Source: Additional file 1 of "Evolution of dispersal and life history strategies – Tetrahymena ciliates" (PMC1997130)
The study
The authors compare ten clonal strains of the freshwater ciliate Tetrahymena thermophila (cells about 60 µm long), measuring growth, survival without nutrients, movement between two connected tubes, colonization by single cells, and changes in cell shape.

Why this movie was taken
Cells of this species can change into an elongated form with very numerous cilia and a caudal flagellum. The movie is cited with the starvation experiment, in which cells were washed by repeated centrifugation, put in nutrient-free water and sampled over time, and was taken to compare the swimming of this form with that of other cells. It is a single view, with no fluorescent marker; cells appear as bright objects on a dark, round field. The study's still pictures were taken through a 4x phase objective, with 10 µl samples in a counting-slide chamber; whether the movie used the same setup is not stated. Strain, time since nutrient removal, frame interval and scale are not given. About half of the file's frames are duplicates.

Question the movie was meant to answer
How do the cells in this sample swim, and do they differ from one another in speed and in path?

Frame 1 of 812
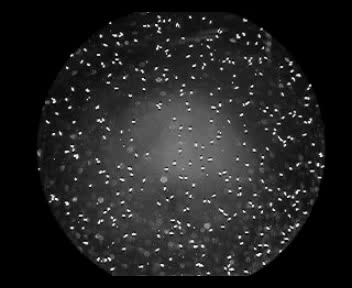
This is a crowd of several hundred *Tetrahymena thermophila*, each a single-celled swimmer driven by its own cilia. In this species, rows of cilia run along the cell; dynein motors bend them in coordinated, slightly oblique waves, so the cell normally advances along a helix while rotating on its long axis. At this size viscosity dominates and a cell stops almost as soon as its cilia stop, so speed reports ongoing ciliary work, and turns report changes in beat direction, often triggered by calcium entry. Removing nutrients ends growth and, in some cells, leads to an elongated form with more cilia and a caudal flagellum, probably suited to fast dispersal. The movie asks whether such cells swim faster or straighter than their neighbours.

Here most cells are short ovals lying at many different angles, with no common heading that would suggest flow or a shared attractant. Most are separate; some touch in pairs or short chains, which could be chance contact, division or, only if mating types were mixed, conjugation. No cell is clearly the elongated form, and cilia or a flagellum would not be resolved at this scale. The faint round blurs are probably out-of-focus cells or debris. One frame cannot show which cells are swimming.

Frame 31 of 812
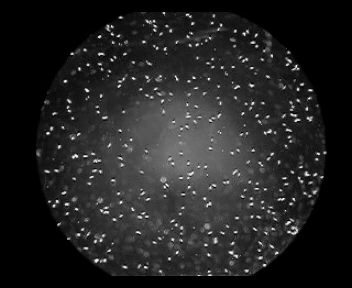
Most of these *Tetrahymena* swim slowly or stay local, but a few already travel far faster. Down the right side, one cell covers about 20 body lengths between frames 9 and 31 on a nearly straight path, roughly two body lengths per new image. Another runs from right of the centre toward the middle, about 14 body lengths in little more time. By contrast, about half of the bright bodies that can be followed have moved less than one body length by frame 31. The slow neighbours are not carried along with the fast cells, so each cell's own ciliary beat explains this better than a current. The faint round blurs stay fixed and are therefore unlikely to be out-of-focus swimmers, as I suggested earlier; debris, immobile cells or marks in the optics fit better.

A close pair between the centre and the lower right edge stays in place while its outline and angle change, perhaps because the cells are turning on the spot, held together or touching a surface. Near that edge several cells now form a tight ring, which could be a brief crossing of paths.

Speed and path therefore differ strongly between cells from the start, although the fast ones are not visibly a different shape at this scale.

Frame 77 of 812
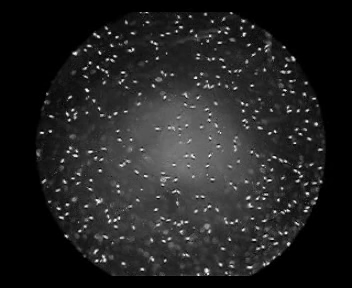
A small set of these *Tetrahymena* now cross much of the field while most neighbours barely shift. From the middle, one cell runs about 20 body lengths almost straight toward the left between frames 31 and 67. A second swims some 24 body lengths from right of the centre toward the lower margin, and a third about 27 along the lower part of the field. They advance one to two body lengths per new image, against about a fifth for an ordinary moving cell, and hardly turn. About five such swimmers are present at once, 1–2% of the cells. Steady, strong forward ciliary beating with few reversals would explain this; it fits the dispersal form, but the fast cells look like ordinary or only slightly longer ovals.

Ordinary cells keep meeting without staying together. The tight ring near the lower right edge opens within a few frames and its cells scatter, supporting a brief crossing. A clump between that area and the centre likewise forms and separates, while a looser cluster nearer the edge lasts longer. The close pair noted earlier now appears as two separate cells, if they are the same individuals. Lasting attachment, as in conjugation, therefore looks unlikely for most contacts.

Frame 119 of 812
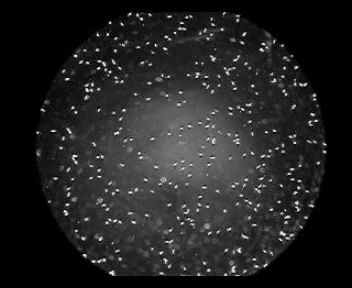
Fast, nearly straight *Tetrahymena* keep passing through a slow crowd. One swims from the lower right to the lower left margin between frames 85 and 119, about 32 body lengths; another goes from just below the centre to the left edge, about 27. At one and a half to two body lengths per new image these cells leave ordinary swimmers, which follow short, bending paths, far behind.

At the other extreme, a few bodies remain local. Just below the centre, one cell-like body and a smaller, dimmer one beside it hold position throughout while swimmers pass. An attached, inactive or dead cell, with debris beside it, would fit; drifting fluid would probably have moved them unless they were stuck.

Farther toward the lower right edge, two cells, probably the same individuals, linger as their gap opens and closes. That suggests slow or tightly turning swimmers meeting repeatedly, not a firmly joined conjugating pair.

Near that edge, a loose group tightens by the end. Cells may be held up at a boundary, although chance crossings or attraction to something there are also possible. A few longer bright shapes appear, including one near the left edge, but cells overlapping end to end could produce them, and they are not the fast swimmers followed here.

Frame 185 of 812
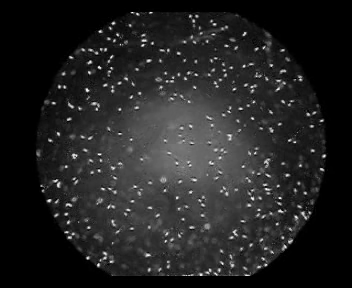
The contrast between fast and slow *Tetrahymena* persists. One cell swims almost straight from right of the centre to the lower margin between frames 119 and 153, about 31 body lengths; another follows a similar course farther right, about 26. Two near-parallel courses could hint at a current, but the crowded cells beside them are not swept along, so strong, steady ciliary beating fits better.

The slow majority keep redistributing, and most of their gatherings do not last. The group near the lower right edge, which I thought might be held at a boundary, spreads out early in the interval. Cells then crowd loosely between that area and the centre, touch in short chains, and partly separate again by the end. Crossing paths explain this turnover better than a fixed attractant or firm pairing, although brief slowing after contact could help groups form.

Below and slightly right of the centre, three or four cells, probably the same ones, stay within a few body lengths of one another, changing angle and spacing. They are apparently active but gain little ground, as expected if they turn often, swim slowly or graze a surface.

The longer shapes seen earlier do not persist as recognisable cells.

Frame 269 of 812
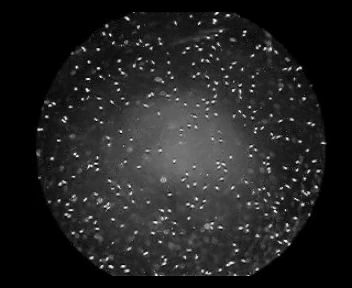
These *Tetrahymena* now span the full range from cells that cross the field to cells that barely move. One swims from the upper margin to the right edge between frames 185 and 245, about 53 body lengths on one nearly straight, gently curving course. A second covers about 49 down the right side between frames 199 and 247, at roughly two body lengths per new image. Such long runs without a reversal or a tumble-like turn suggest sustained forward ciliary beating.

Toward the right edge, two cells, probably the same throughout, start about one body length apart and draw away from each other almost in line until the gap is about three. Each gains only a body length or so. Weak ciliary propulsion, frequent turning or swimming against a surface could explain this. The slow parting could follow chance contact or a recent division, but no cleavage is visible, and lasting conjugation is unlikely for this pair.

Just right of and below the centre, three or four cells gather during the later part of the interval and stay close. Farther toward the lower right, chains form and break, again consistent with crossing paths. The slow cells look like ordinary ovals; the fast ones are at most slightly longer, and blur from their motion could account for that.

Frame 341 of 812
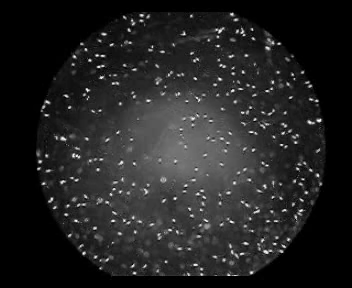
Two more *Tetrahymena* cross most of the field in this interval. One swims from right of the centre through the middle toward the left edge between frames 281 and 341, about 45 body lengths; another runs down the right side to the lower margin between frames 269 and 313, about 44. Both keep nearly straight courses while slower neighbours wander, so rapid, persistent swimming belongs to particular cells and not to the fluid around them.

Among the slow majority one gathering lasts longer than those before. Near the lower right edge a loose group tightens early, then becomes a shifting chain that lies a little farther along the margin by the end. Its spacing and angles keep changing, so the cells are active and not stuck together; whether members are replaced is unclear. Repeated turning or a local attractant could hold them there. My earlier boundary idea needs caution, because the round margin may be only the limit of the view.

Between there and the lower centre, several cells collect around a fixed blurred body, then mostly disperse. If it is debris, they may have paused on contact or sampled it, but chance crossing is also possible and no feeding can be seen.

Left of the centre, one cell-sized body barely moves.

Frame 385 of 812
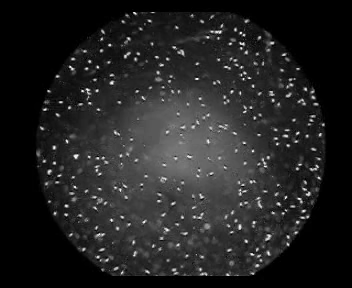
These *Tetrahymena* divide into a few that cross the field, many that wander and a minority that stay local. One fast cell passes from the upper right through the central region toward the left edge over the whole interval, about 43 body lengths; another swims from the lower right toward the lower left, about 36. Each advances about two body lengths per new image and hardly turns.

Between the centre and right edge, two cells, probably the same throughout, stay about two to three body lengths apart: one holds its place while the other creeps roughly two body lengths away. A resting or attached cell beside one with weak ciliary propulsion would fit.

Farther toward the lower right, cells remain beside a fixed blurred body. They begin as a pair, change angle and spacing, and become a loose group of about four by the end. This could be contact slowing or local attraction, although members could be exchanged.

Near the left edge, a small group that has occupied the same spot since the start tightens into one bright clump without travelling. Its cells change angle but do not leave, so adhesion or attachment explains it better than overlap. The chain at the lower right edge has broken up, so it was not a lasting attachment.

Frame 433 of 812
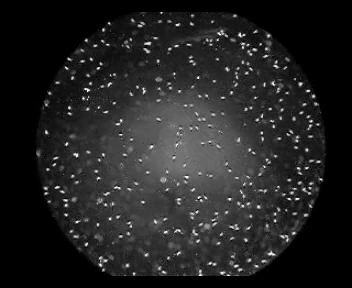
Several *Tetrahymena* again outrun the crowd. One swims from below the centre to the lower left between frames 385 and 415, about 28–30 body lengths. Two others travel nearly parallel toward the left along the upper part of the field, each about 29, while slower cells beside them follow short, bending paths. A shared edge, surface or cue might align these two, but that is a guess.

Some places hold cells longer than random crossings would easily explain. Toward the left edge, the compact bright clump stays almost fixed while nearby swimmers are replaced, so adhesion or attachment fits. Above it, also on the left, a bright body and fine specks stay exactly in place while other cells come and go around them. The visitors may slow or graze on contact, though feeding cannot be seen; the fixed body could be a dead or attached cell, or debris.

Between the centre and the lower right edge, scattered cells draw into a tight cluster, open into a loose row, then spread out. Its short life suits crossing paths, perhaps with slowing and turning on contact. At the fixed blurred body nearby, the group thins to about two before a short chain forms beside it, so any hold there is weak.

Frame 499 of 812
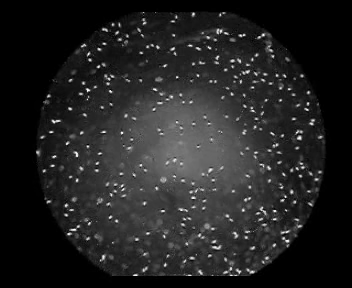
Fast transit and local lingering continue side by side among these *Tetrahymena*. Late in the interval one cell swims about 20 body lengths along the lower margin; another covers about 19 from below and left of the centre toward the left edge between frames 449 and 473, and a third sets off along the upper part of the field. All hold a nearly straight line at more than one body length per new image.

Just right of the centre, two ovals, probably the same cells, hold almost unchanged positions about two body lengths apart through the later part of the interval. Resting, attachment or a stalled ciliary beat would fit. Farther toward the lower right edge, a close pair and a neighbouring cell also stay nearly in place, and by the end others gather around the neighbour. Passing swimmers may slow or turn on contact with stationary cells, but chance crowding is possible.

A spaced file near the centre shifts only slightly at first, then disperses, so its cells were not joined. Cells also leave the fixed blurred body, which weakens my suggestion that it attracts them. The compact clump toward the left edge persists, supporting attachment. Longer shapes below and right of the centre appear only at the end and are probably overlapping cells.

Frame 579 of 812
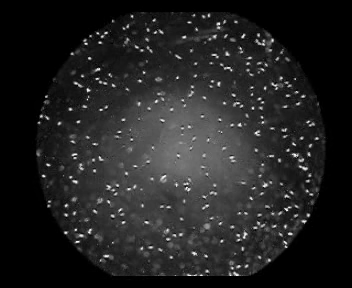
While a few *Tetrahymena* cross the field, others only creep. One fast cell swims from the upper left through the centre to the right side between frames 499 and 561, about 45 body lengths, and another runs about 31 across the upper right before frame 529.

Two cells that I called resting or attached, just right of the centre, are probably weakly mobile instead: both creep up to about a body length toward the centre, while specks beside them stay fixed. Slow ciliary propulsion fits, but because both shift the same way, slight local drift is also possible.

Toward the left edge, the compact clump loosens as a third cell visits and leaves, but two touching cells stay at its place to the end, changing angle. They may be stuck together, attached while still beating, dividing or conjugating; the last would need mixed mating types, and none can be told apart here. Near the right edge, about seven cells crowd together midway, then spread into a loose chain along the margin, an active gathering with turnover. At the fixed blurred body toward the lower right, cells visit early and then leave it bare, further weakening the attraction idea.

The longer shapes right of and below the centre are quickly replaced by ordinary ovals, consistent with overlap.

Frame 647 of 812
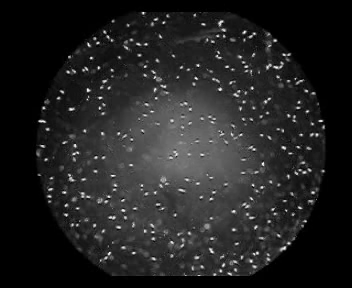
These *Tetrahymena* still include a few long-distance swimmers. One travels from above the centre toward the left edge between frames 607 and 643, about 36 body lengths. Another crosses the middle from right to left at a gentler pace, about one body length per new image, yet just as straight, so fast cells themselves vary in speed.

For slower cells, contact with fixed objects again holds them only for a while. Toward the upper right edge, several ovals surround a round blurred body early on, changing angle and spacing. They thin into a loose row beside it and then leave it nearly bare. Cells may slow or turn on contact, then resume forward ciliary beating, although chance crossings could give the same turnover. In the second half, a few cells gather around a fine fixed speck right of the centre. Whether the same individuals stay there is unclear, and feeding cannot be seen.

Just below the centre, a tight group scatters early, while the fixed body beside it stays put. By the end, about five cells form a curved row near the upper right edge. Headings still differ between cells, and these gatherings turn over, although the touching pair toward the left edge remains in place.

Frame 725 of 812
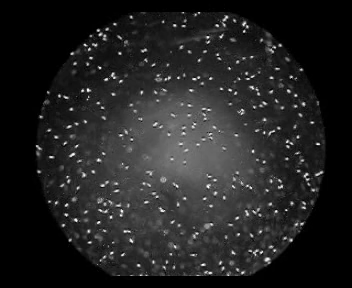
Fast *Tetrahymena* are now fewer, but they still stand apart. Between frames 695 and 725 one swims from the lower centre toward the left, about 28 body lengths on an almost straight line; another covers about 19 through the middle. The ordinary cells keep the same slow pace as before, so the drop in fast swimmers probably reflects cells leaving the view or being lost in the crowd, not a general decline in motility.

A few cells with little net travel slowly meet. Right of and slightly above the centre, two ovals, probably the same throughout, narrow their gap until they touch, and end in a tight cluster with a third cell. Weak ciliary propulsion, repeated turning or grazing a surface could bring them together. Adhesion is possible, but early pairing for conjugation would need mixed mating types and longer contact than is shown.

Farther right, beside a faint fixed blur, a cell, if the same one, shifts less than a body length through most of the interval, as expected of a resting or lightly held cell.

The curved row near the upper right edge loosens. Cells then gather beside a fixed blurred body there and mostly disperse. Crowding along the lower right margin also forms and thins, again with turnover.

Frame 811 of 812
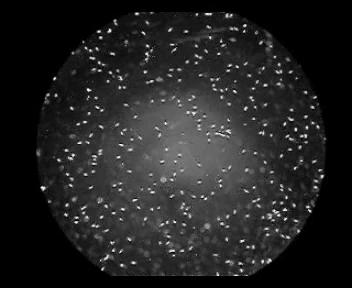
To the end, a few *Tetrahymena* swim far and straight while most wander. One runs from the upper margin down the right side between frames 729 and 775, about 38 body lengths; another goes about 25 from the right edge toward the upper centre.

Contact still only delays most slow cells. The tight cluster right of and above the centre breaks up early, so early conjugation now looks unlikely there. Toward the lower right, cells converge in the second half into a crowd of roughly ten that lasts to the end while its spacing and angles change. Slowing and turning on contact could prolong it, perhaps around debris, but members may be exchanged. Toward the left edge the touching pair still turns in place, an exception to this turnover.

Just right of the centre, a loose group tightens late and includes a shape about three body lengths long. It appears only at the end among touching ovals, so cells in file explain it better than one elongated cell.

Overall, the cells do differ in speed and path: a few hold long, nearly straight courses several times faster than ordinary swimmers. Their outline is too small here to prove that they are the elongated form, but the authors later described elongated dispersal morphs as much faster than round cells in the movie with this study [PMC2768715].

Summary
*Tetrahymena* swims by beating rows of cilia. From other work, coordinated beating drives *T. thermophila* along a right-handed helix, and changes in stroke direction alter its path [PMC8531007]. No frame interval is given, so times are frame numbers and speeds are body lengths per new image.

Several hundred mostly short, oval cells shared the field. Many barely moved: by frame 31 about half of the bright bodies that could be followed had shifted less than one body length. Ordinary moving cells gained about a fifth of a body length per new image on bending paths, a pace that did not change through the movie. A small set, about five or six at a time early and two or three late (1–2% of cells), swam one to two body lengths per new image on nearly straight courses. Single runs covered about 53 body lengths (frames 185–245), 49 (199–247) and 45 (281–341 and 499–561). Fixed bodies stayed put and slow neighbours were not carried along, so ciliary swimming fits better than flow.

Slow cells repeatedly gathered and dispersed, which suits crossing paths and reversible contact better than conjugation. One touching pair toward the left edge, at times with a third cell, kept its place from frame 1 to 811 while changing angle.

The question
The cells differ clearly in speed and in path. The fast minority moved about five to ten times as fast as ordinary moving cells and held that speed within a run. They turned only about 5° per two body lengths travelled, against roughly 17–21° for ordinary swimmers. Very few cells had intermediate speeds. Others turned locally, crept (frames 185–269, 499–579) or stayed put.

Whether the fast cells are the elongated form can only be partly judged from the movie. They appear about a fifth longer than slow cells and a tenth longer than brisk ordinary ones, a difference that slight motion blur could produce; cilia and the caudal flagellum are not resolved. The authors later used the movie accompanying this study to show elongated dispersal morphs moving much faster than round cells [PMC2768715], which supports that reading. In a later study of this species, faster cells also swam straighter [PMC6924321]. The longer shapes at frames 119, 499 and 811 were probably overlapping cells, not these swimmers.

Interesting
1. Fast swimming may be a lasting form or a temporary state. Fast cells kept their speed across the field, which favours a lasting form, but they were lost at the margin or in the crowd. More of their runs headed toward the lower part of the field than the upper, perhaps because of a surface, a cue or where they entered. Confidence is high that they are fast and straight, moderate that they are the dispersal form, low about the heading. High-magnification imaging of cells first tracked at low power, and rotating the chamber, would test this.

2. A pair toward the left edge stays together throughout while turning, and two cell-sized bodies near the lower left margin also stay in place, though passing cells sometimes hide one. The pair could be stuck, dividing or conjugating; the single bodies dead, attached or debris. Confidence is high that they stay, low about what they are. A viability dye, nuclear staining and imaging of cilia would separate these.

3. Slow cells gather around some fixed objects, then leave (upper right, frames 579–647), and crowd repeatedly toward the lower right (119, 341, 811). Contact slowing or surface sliding is plausible, since *T. pyriformis* slides along surfaces and accumulates there as cilia touching the wall nearly stop [PMC6284593]. Weak attraction, uneven depth or chance crossings remain possible, so confidence is low to moderate. Inert beads, nutrient-releasing beads and simulated random tracks could be compared.

